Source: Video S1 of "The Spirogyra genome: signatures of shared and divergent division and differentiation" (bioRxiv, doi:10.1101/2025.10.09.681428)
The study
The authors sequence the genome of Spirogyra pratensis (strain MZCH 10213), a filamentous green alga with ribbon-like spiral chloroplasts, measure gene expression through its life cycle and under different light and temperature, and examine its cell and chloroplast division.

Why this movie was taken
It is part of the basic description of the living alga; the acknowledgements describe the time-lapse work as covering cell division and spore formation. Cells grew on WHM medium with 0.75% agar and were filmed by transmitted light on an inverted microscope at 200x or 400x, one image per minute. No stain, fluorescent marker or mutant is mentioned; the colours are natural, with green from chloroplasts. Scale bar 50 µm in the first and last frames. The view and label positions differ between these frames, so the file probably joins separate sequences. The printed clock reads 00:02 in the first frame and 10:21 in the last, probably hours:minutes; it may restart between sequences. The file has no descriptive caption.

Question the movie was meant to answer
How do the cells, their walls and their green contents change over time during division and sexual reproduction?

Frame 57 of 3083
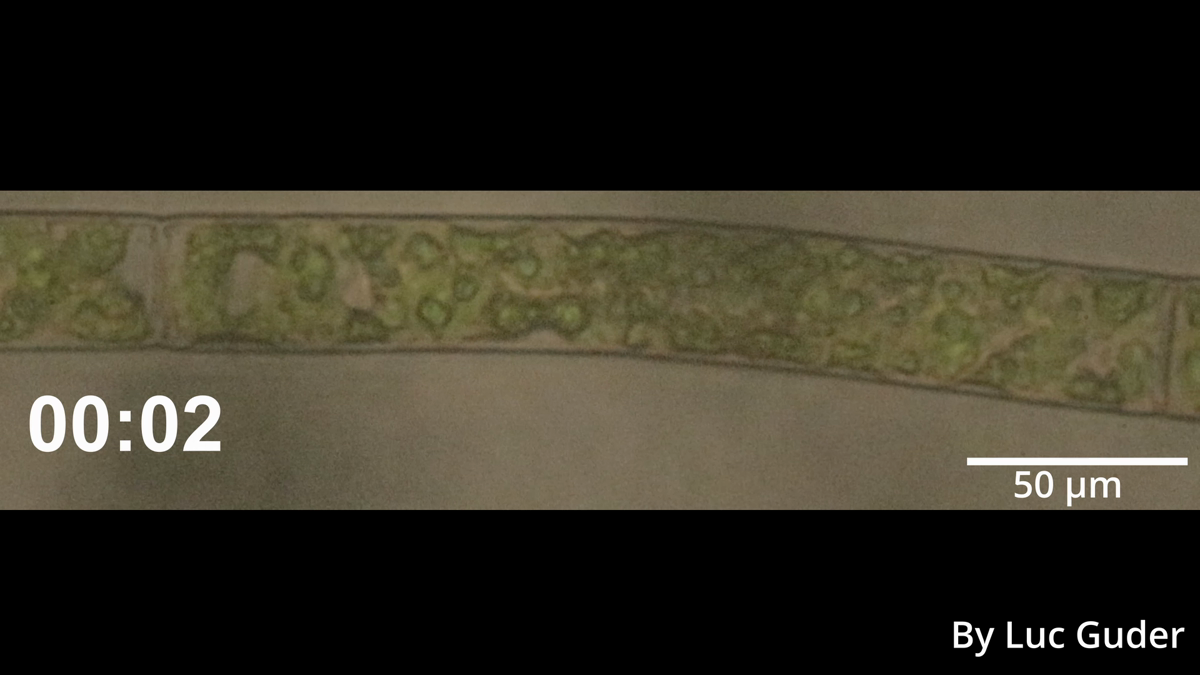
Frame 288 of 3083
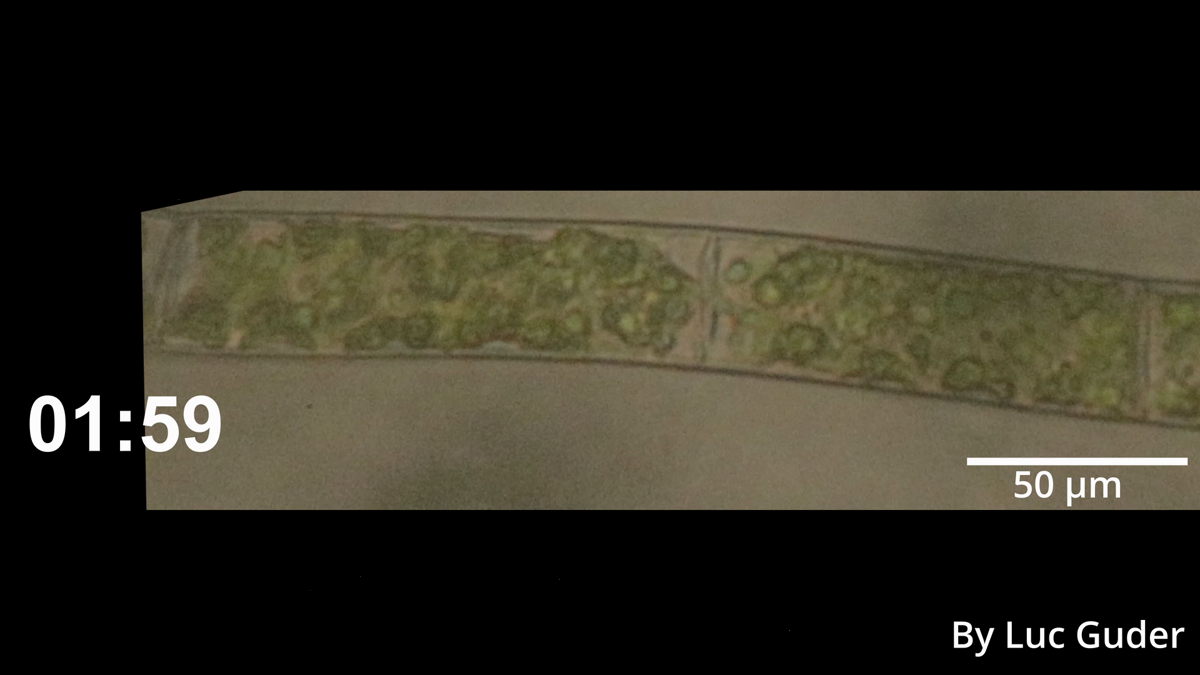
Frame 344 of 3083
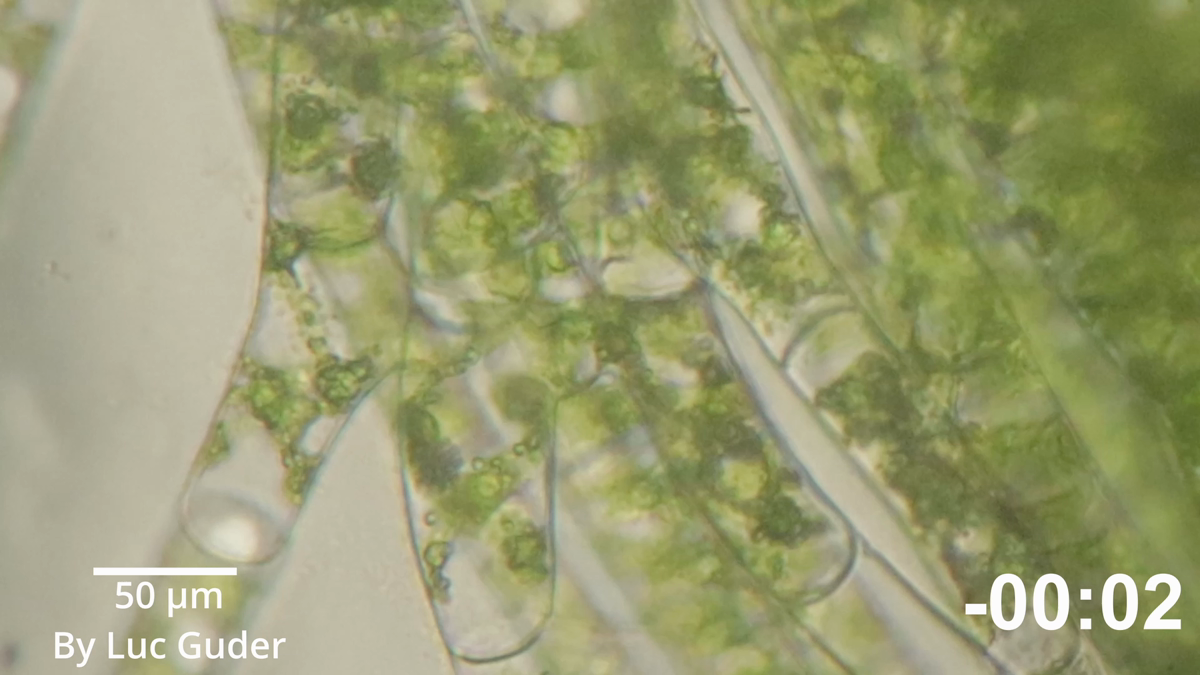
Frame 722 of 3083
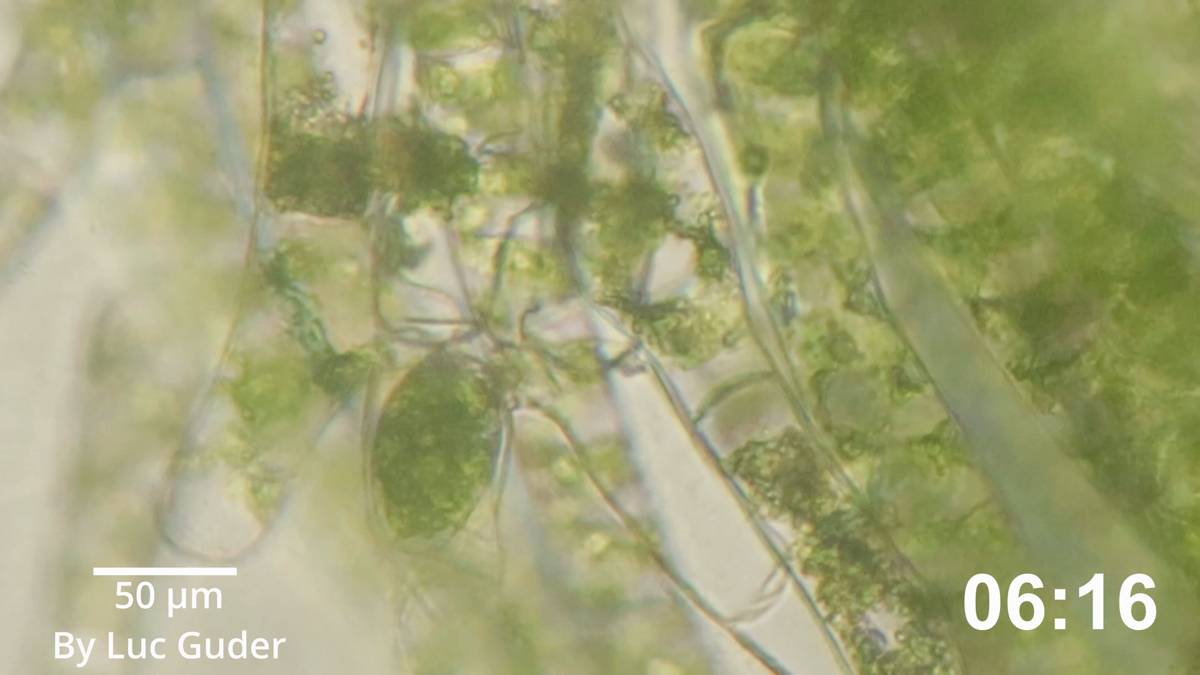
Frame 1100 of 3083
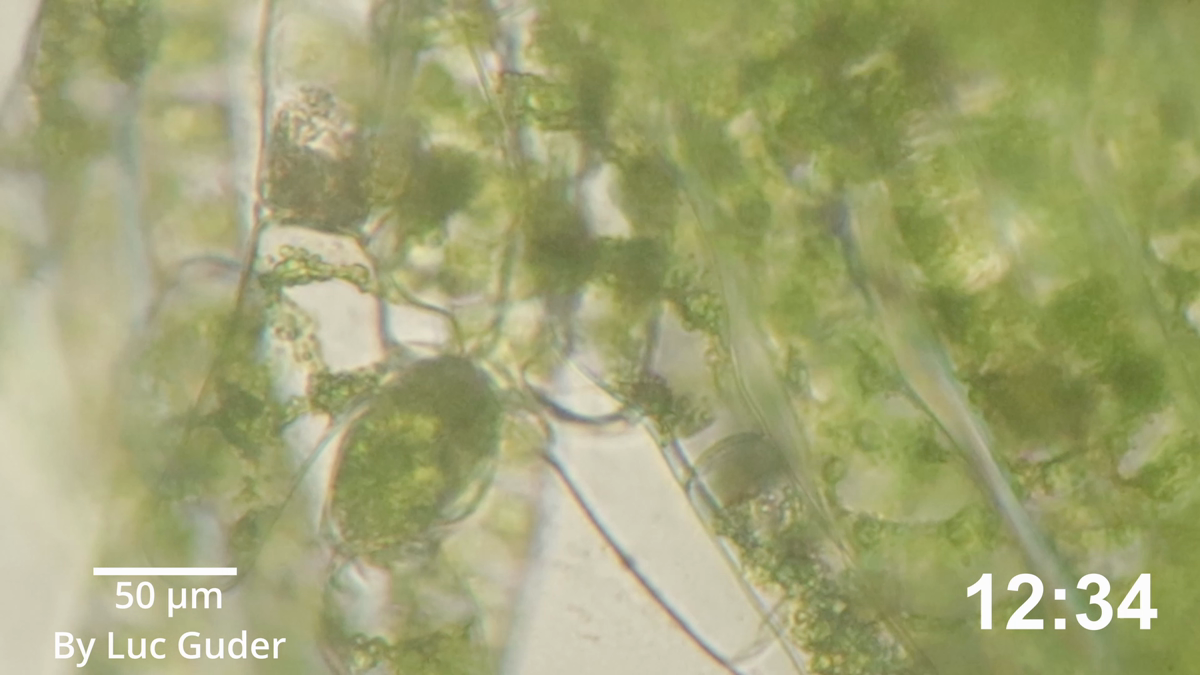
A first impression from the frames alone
A cross wall snaps out and back shortly before protoplast transfer. The wall is bowed away from the recipient at 00:58 and into it at 02:22. The notes place the two flips at 00:46-00:52 and 02:16-02:22, each within minutes. The second flip comes about 25 minutes before the donor's chloroplast enters, and near the time the partition in the passage is last traced (02:04) and then lost (02:16). The wall may work as a natural pressure gauge: the cell beyond loses pressure first, then the recipient does. Passage opening or the start of recipient contraction could cause the second drop. One event cannot separate cause from coincidence, and the cell beyond is also condensing.

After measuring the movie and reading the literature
Mating algal cells: a dividing wall flips twice
In one filmed field of mating Spirogyra, the curved wall between two neighbouring cells flipped out and about an hour and a half later back, each time within six minutes, and a second wall flipped once; a change in which cell has the higher pressure is the likely but unmeasured cause.

What is untested comes first. No pressure was measured, no focal series exists, and frames are six minutes apart, so cause is inferred from timing. The Fig. S16 image could not be opened; its legend lists still life-cycle images.

When Spirogyra mates, one cell's contents pass through a passage into its partner. Each partner also shares a thin cross wall with the next cell in its filament, and a pressure difference should bow that wall towards the weaker cell (established mechanics).

The reported double flip is real. The wall bows into the recipient until 00:46, into the upper cell from 00:52 to 02:16, and back from 02:22. A drift-corrected kymograph shows two steps with stable positions between, about 14 and 12 µm at the apex. Local sharpness, the wall's anchor, a neighbouring wall and the far field hold steady, which makes a focus swap unlikely. I found a second wall, in the left filament, that reversed once between 01:16 and 01:22. That is three flips on two walls in one field.

In two of three flips, the cell entered by the wall rearranged in the same step: 2.47 times median in the upper cell, 4.8 in the left cell, although the left window overlaps the moving wall. Loss of pressure in a condensing cell fits; a direct pull is not excluded.

The third flip does not follow that rule. The recipient was quiet (1.03). Its passage partition was last traced at 02:04 and not seen at 02:16, and donor contents entered 24-36 minutes after the flip. Passage opening is therefore a candidate, seen once. Against it, the partition curved back towards the donor just before it vanished, and its loss may be loss of contrast; recovery of pressure in the upper cell would give the same flip. Later bursts in the left cell brought no new flip.

Of two filmed transfers, one shows no flip, although its walls were viewed at intervals up to 30 minutes. An apparent change there was a wall uncovered by a retreating chloroplast. One dividing filament showed none. Flips are thus not shown to be needed for, or typical of, mating.

The source-paper passages and figures examined do not mention this. The nearest paper opened, PMC6533312, describes end walls and inflated mating cells but, in the passage returned, no movement. Older work that I could not reach probably covers the principle. I put pressure reversal at 0.8 and the passage-opening trigger for the return flip at 0.4.

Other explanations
1. Two walls swapping focus: about 0.03. Sharpness, anchor, far field and one neighbouring wall unchanged, old position vacated; no z-stack. 
2. Splice or stage jump: about 0.01; clock runs on, surroundings hold position. 
3. Protoplast pulls the wall directly: about 0.1. For: 2 of 3 flips coincide with rearrangement in the cell entered. Against: flip 2 has no burst in recipient or upper cell (1.03, 0.92) and clear space lies beside the wall. 
4. Within the pressure reading, the upper cell regains pressure at 02:22 instead of the recipient losing it: about 0.3. The wall reports only the difference; not testable here. 
5. Recipient contraction drives flip 2: about 0.1; no burst at that step. 
6. Local drying or osmotic change: about 0.06; the single other wall followed did not move and wall 2 flipped at another time, but few walls could be followed.

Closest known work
Nearest paper opened: PMC6533312 (by keyword), induced conjugation in 13 Spirogyra species. Same: the mating process; it tabulates end-wall type, gametangium inflation and sterile cells beside gametangia. Differs: the passage returned has no turgor, time-lapse or wall movement. Left as new relative to it: the timed flips. 
PMC10978657 (by keyword): Spirogyra zygospores in 3D; mentions cytoplasmic condensation; no wall movement in the passage returned. 
PMC11449217 (by keyword): review; its one hit concerns stained cross walls. 
PMC8402014 (by keyword): no match. 
PMC10023807 (found, not opened): fungal septal pore plugging; remote. 
Recalled, untested: older Spirogyra work on turgor loss in gametangia, bulging cross walls and eversion of end walls. It is mostly outside PubMed Central, so absence from six searches is weak evidence of novelty.

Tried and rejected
Focus change, drift and splice: rejected. A flip of the 400x donor's right wall: it was already bowed into the donor and was uncovered by the retreating chloroplast. Recipient contraction at flip 2: no burst (1.03x). Flips in the division sequence: none seen. Donor rise at 493-499 (1.54x) is below the far control (1.81x), so not counted. Whole-field change at 547-559 is in the far control too and was ignored. The wider claim that wall flips report pressure in mating Spirogyra generally was dropped: 1 of 2 filmed transfers lacks one.

